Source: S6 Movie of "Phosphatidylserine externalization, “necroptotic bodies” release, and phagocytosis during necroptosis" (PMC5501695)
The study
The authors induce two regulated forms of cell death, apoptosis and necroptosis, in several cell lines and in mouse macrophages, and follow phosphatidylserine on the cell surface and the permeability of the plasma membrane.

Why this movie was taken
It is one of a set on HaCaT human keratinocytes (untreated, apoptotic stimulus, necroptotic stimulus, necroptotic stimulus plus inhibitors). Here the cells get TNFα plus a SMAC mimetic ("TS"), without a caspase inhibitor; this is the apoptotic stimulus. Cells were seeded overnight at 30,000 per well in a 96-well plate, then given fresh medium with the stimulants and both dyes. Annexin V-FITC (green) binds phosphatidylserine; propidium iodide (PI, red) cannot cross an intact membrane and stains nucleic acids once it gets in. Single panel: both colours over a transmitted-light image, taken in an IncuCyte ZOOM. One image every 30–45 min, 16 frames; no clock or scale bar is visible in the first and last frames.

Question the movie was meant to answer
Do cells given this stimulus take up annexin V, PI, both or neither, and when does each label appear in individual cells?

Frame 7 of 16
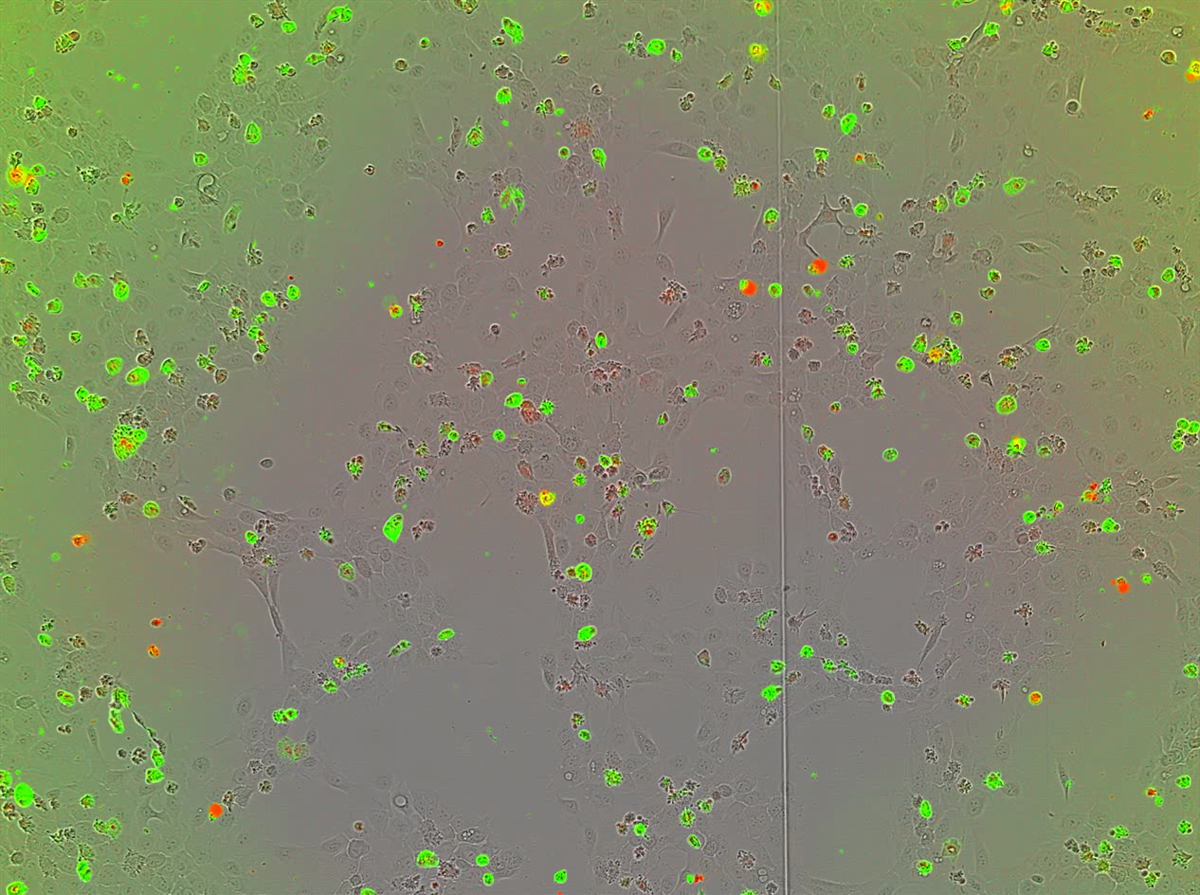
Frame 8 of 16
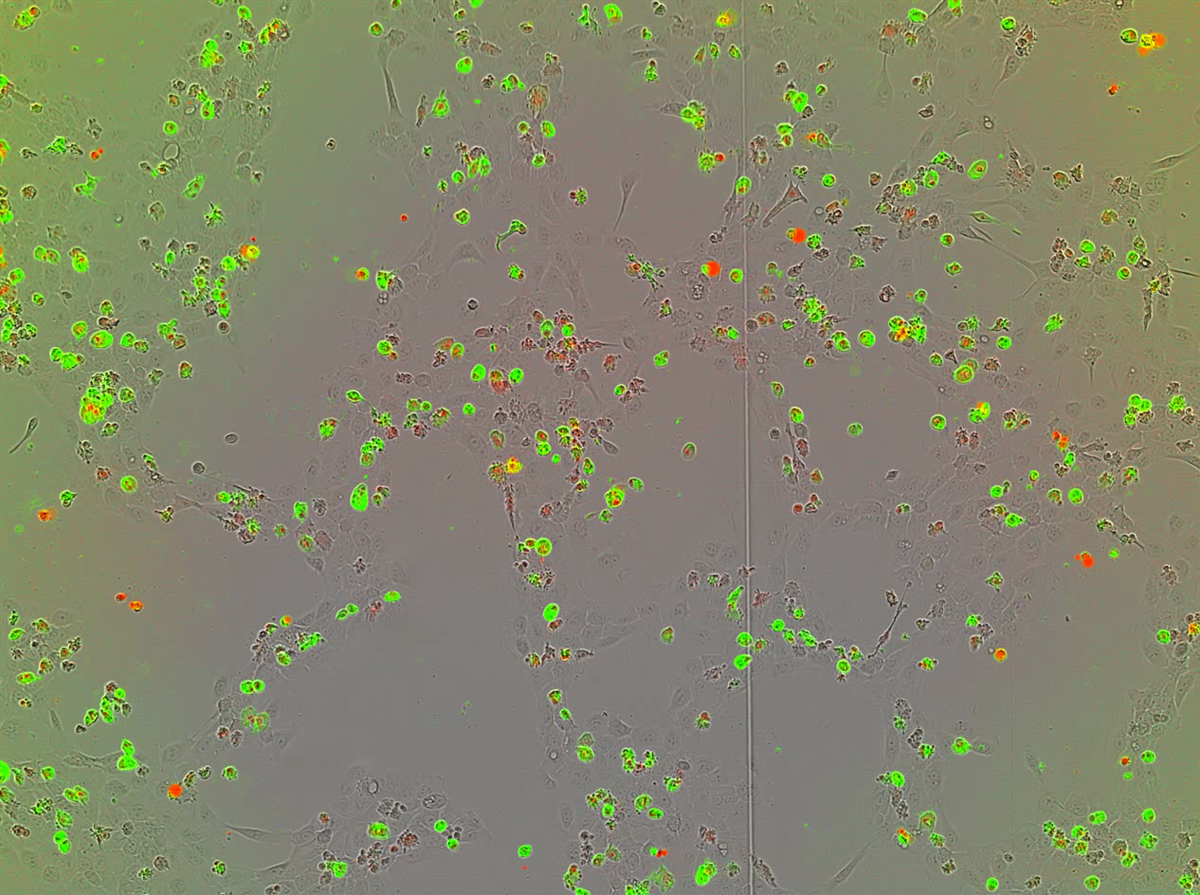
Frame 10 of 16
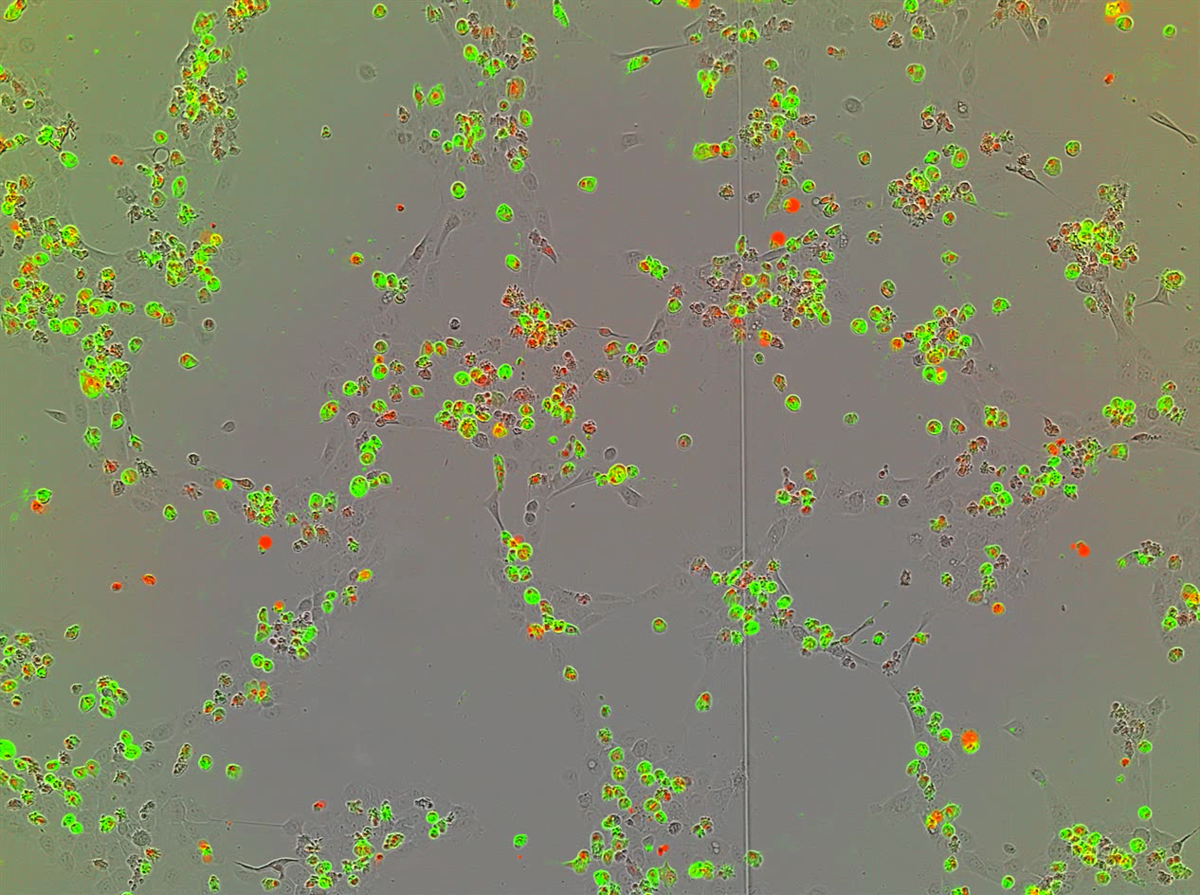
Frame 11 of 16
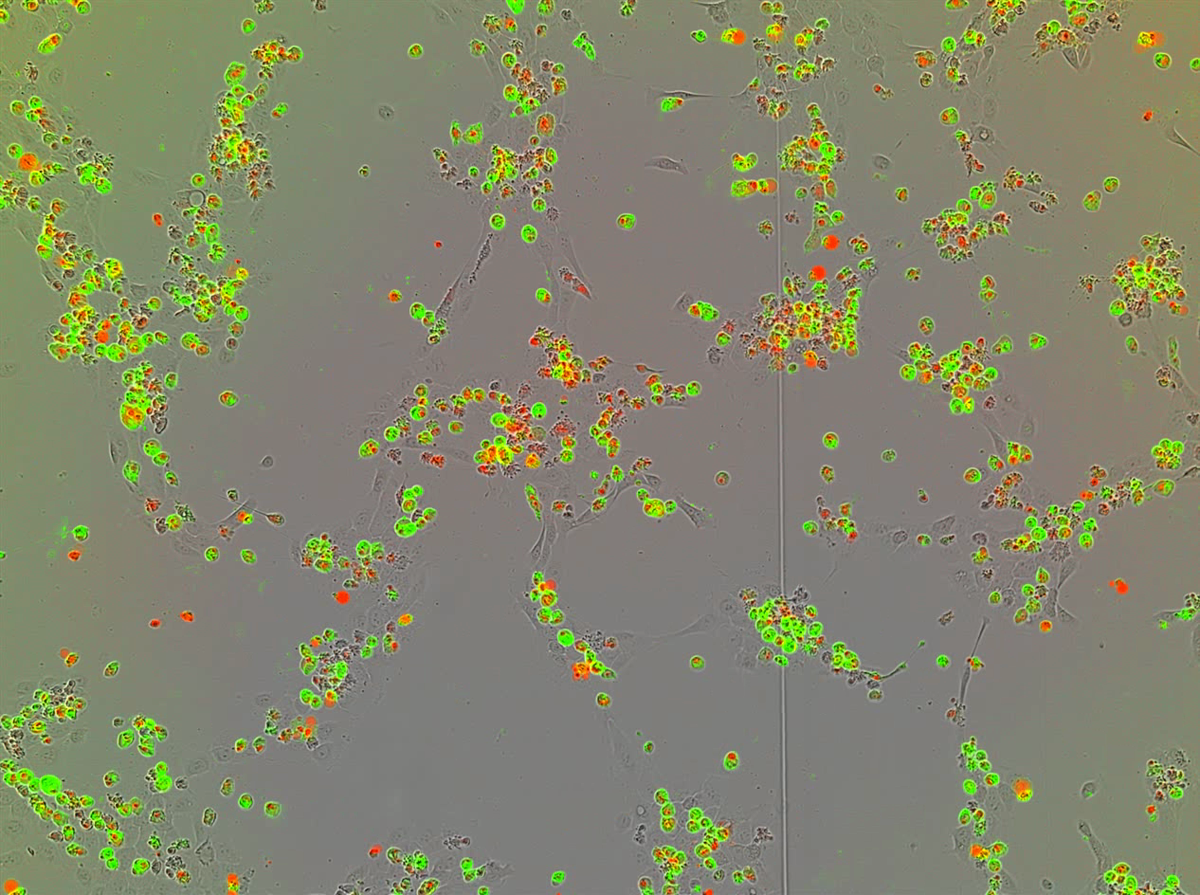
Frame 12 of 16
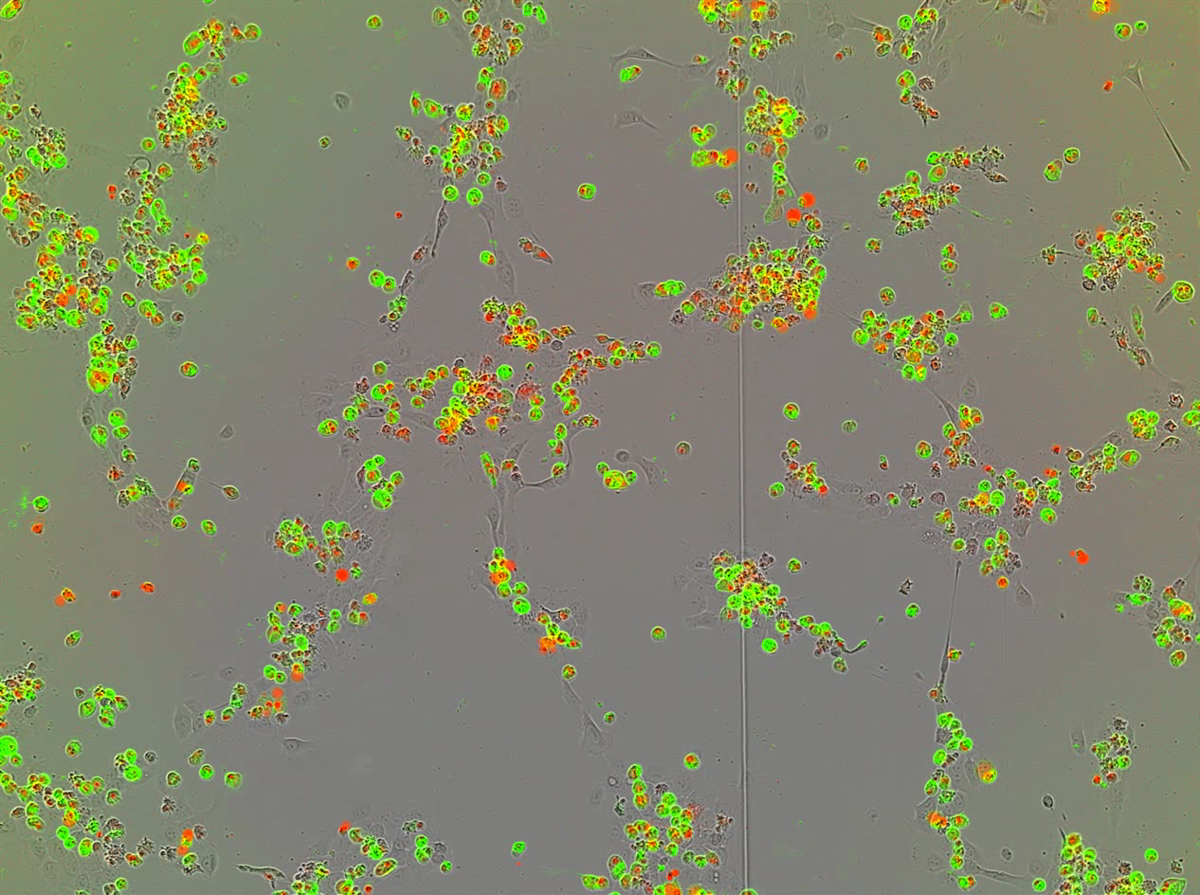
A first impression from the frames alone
A minority of attached cells admit PI before, or together with, annexin V. Seen: the spread cell has a PI-positive nucleus by frame 8 and annexin V only in frames 9-10; the spindle-shaped pair holds PI cores for at least two frames before annexin V appears by frame 14; two flat cells gain both labels together in frame 6. Known: apoptosis should expose phosphatidylserine first, and a leaky membrane lets annexin V reach the inner leaflet. Inference: under a stimulus with caspases uninhibited, a few cells may die by a lytic route (necroptosis in cells with low caspase-8 activity, or gasdermin E cleavage), or they exposed phosphatidylserine too weakly to see.

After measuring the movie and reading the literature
Some dying skin cells leak before annexin shows
In one field of human keratinocytes given an apoptotic stimulus, 24 of 96 tracked dying cells showed a trace of the "leaky membrane" dye PI one image or more before annexin V became visible, against 1 of 86 under the necroptotic stimulus, but the order depends on how strong a signal is required.

The order reported here depends on detection threshold, comes from one colour-merged TS field, and has no replicate or mechanism test. Within that limit the first reader's cells are real.

Apoptotic cells are expected to bind annexin V first and admit PI later. Of the five named cells, three clearly break that order: the spread cell has nuclear PI in frame 8 with annexin at background until frame 9, and both spindle cells hold bright PI in frames 10–11 or 11 with no annexin until frame 12. Of the flat pair, the left cell gains both labels together in frame 6 and the right is undecided.

They are not obviously a separate lytic class. In 96 de-duplicated tracks of freshly blebbing or rounding cells, at equal low thresholds PI came first in 24, annexin in 16, both together in 42 and neither in 14. At threshold 40, PI came first in 10 and annexin in 44; at PI 80 with annexin 18, in none. Only 29 tracks pass a strict step limit; 6 of these are PI-first. Many examples are blebbing cells with a dim red interior that turn green in the next frame. Uneven display haze probably adds to the count: 3 of 23 in grey areas, 21 of 73 in hazy ones, and none of the 7 strict grey tracks.

Haze is not the whole story. Under the necroptotic stimulus the same code gives 1 PI-first of 86 and 56 annexin-first; untreated gives 1 of 54 and the Nec-1s movie 0 of 77, though few cells there are labelled. Scaling each signal to its own maximum still gives PI first in 22 of 52 TS cells, annexin in 3. What is seen, then, is a short or absent annexin-only stage in this TS field.

The cause is untested. Necroptosis is unlikely: Fig 1I shows cleaved caspase-3 and no visible phosphorylated MLKL. A graded caspase-dependent pore, or weakly accessible phosphatidylserine, would fit.

The paper's Fig 1G has annexin leading PI by about 1.5 h at population level, which speaks against PI-first but agrees with my higher thresholds. Fig 3C, read by eye, has fewer annexin-only than triple-positive HaCaT cells in TS and the reverse in TSZ, but does not split annexin-negative cells by PI. I found no mention of PI-first HaCaT cells in the passages read. The nearest paper, PMC3536873, reports leukaemia cells passing directly to double-positive; PMC8720079 reports gradual leak in apoptotic L929. What is left as new is the per-cell order in HaCaT and its contrast with necroptosis, pending raw channels and a second well.

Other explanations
Graded caspase-dependent pore, for example GSDME (about 20%; could also be the mechanism of the best explanation). For: caspase-3 is cleaved in TS HaCaT (Fig 1I); apoptotic pore formation is gradual in L929 (PMC8720079). Against or missing: no gasdermin, size-series or inhibitor test here; cannot be run on this movie.
Display artefact only (about 10%). For: 3 of 23 tracks PI-first in neutral grey areas, 13 of 47 in red haze and 8 of 26 in green haze; green bleeds into R-B. Strict tracks in grey areas give 0 PI-first of 7, so the effect is not shown there. Against: TSZ has the same haze and gives 0 of 39 PI-first in red and 1 of 20 in green; named cells show discrete nuclear PI far above the null; unlabelled dark blebs are not red.
Necroptosis in low-caspase-8 cells (about 5%). Against: no visible pMLKL band in TS HaCaT (Fig 1I) and the opposite order in TSZ (A5 first in 56 of 65 labelled tracks). A blot can miss a few cells; single-cell pMLKL or inhibitor tests were not done under TS.
PI-positive debris or neighbour on the cell: unlikely for the spread cell, whose spot stays with it for at least six frames while the body turns green; possible for some tracks in clumps.
Annexin-only stage missed between frames: would need annexin to bind and vanish before the PI-only frame in the three named cells; for cells labelled in both channels at once (42 of 96) it cannot be excluded.

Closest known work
Nearest: PMC3536873 (passages opened): in leukaemia lines some apoptotic cells go straight from unlabelled to PS+/PI+. Same: no annexin-only stage in part of the cells. Left as new: attached HaCaT under TS followed one by one, with some PI-first, and the contrast with TSZ.
PMC8720079 (passages opened): gradual, GSDME-dependent entry of dextrans before the SYTOX stain in anti-Fas L929, PS exposure unchanged. Same: graded leak. Differs: not PI before annexin.
PMC8289853 (passages opened): impermeant dyes enter apoptotic cells by different routes.
PMC5261025 (passages opened): annexin clearly before DRAQ7/YOYO3 in fibroblasts; the opposite.
PMC5216131, PMC6288192 (passages opened): conflicting roles of GSDME; the latter notes TO-PRO-3 entry through pannexin 1.
PMC3171411 (passages opened): perforin exposes PS while PI is excluded; the reverse.
PMC6551822 (passages opened): the authors' commentary; no PI-first cells in the passages returned.

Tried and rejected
Single-label counts without colour unmixing: bright annexin leaks into R-B. Scoring only at bleb onset: most cells unlabelled, kept as a control for dark blebs. The first tracking (30 of 129 PI-first) held duplicates and is replaced by; the fraction hardly changed (24 of 96), but only 29 of 96 tracks pass the strict step limit. PI-bright floaters and persistent debris (456,224; 174,603) were not used as evidence. Red haze as sole cause: not supported, because TSZ red-haze tracks give 0 of 39, yet haze probably contributes. Searches on PI-positive/annexin-negative order and on TS in HaCaT gave no direct match in the listed results.

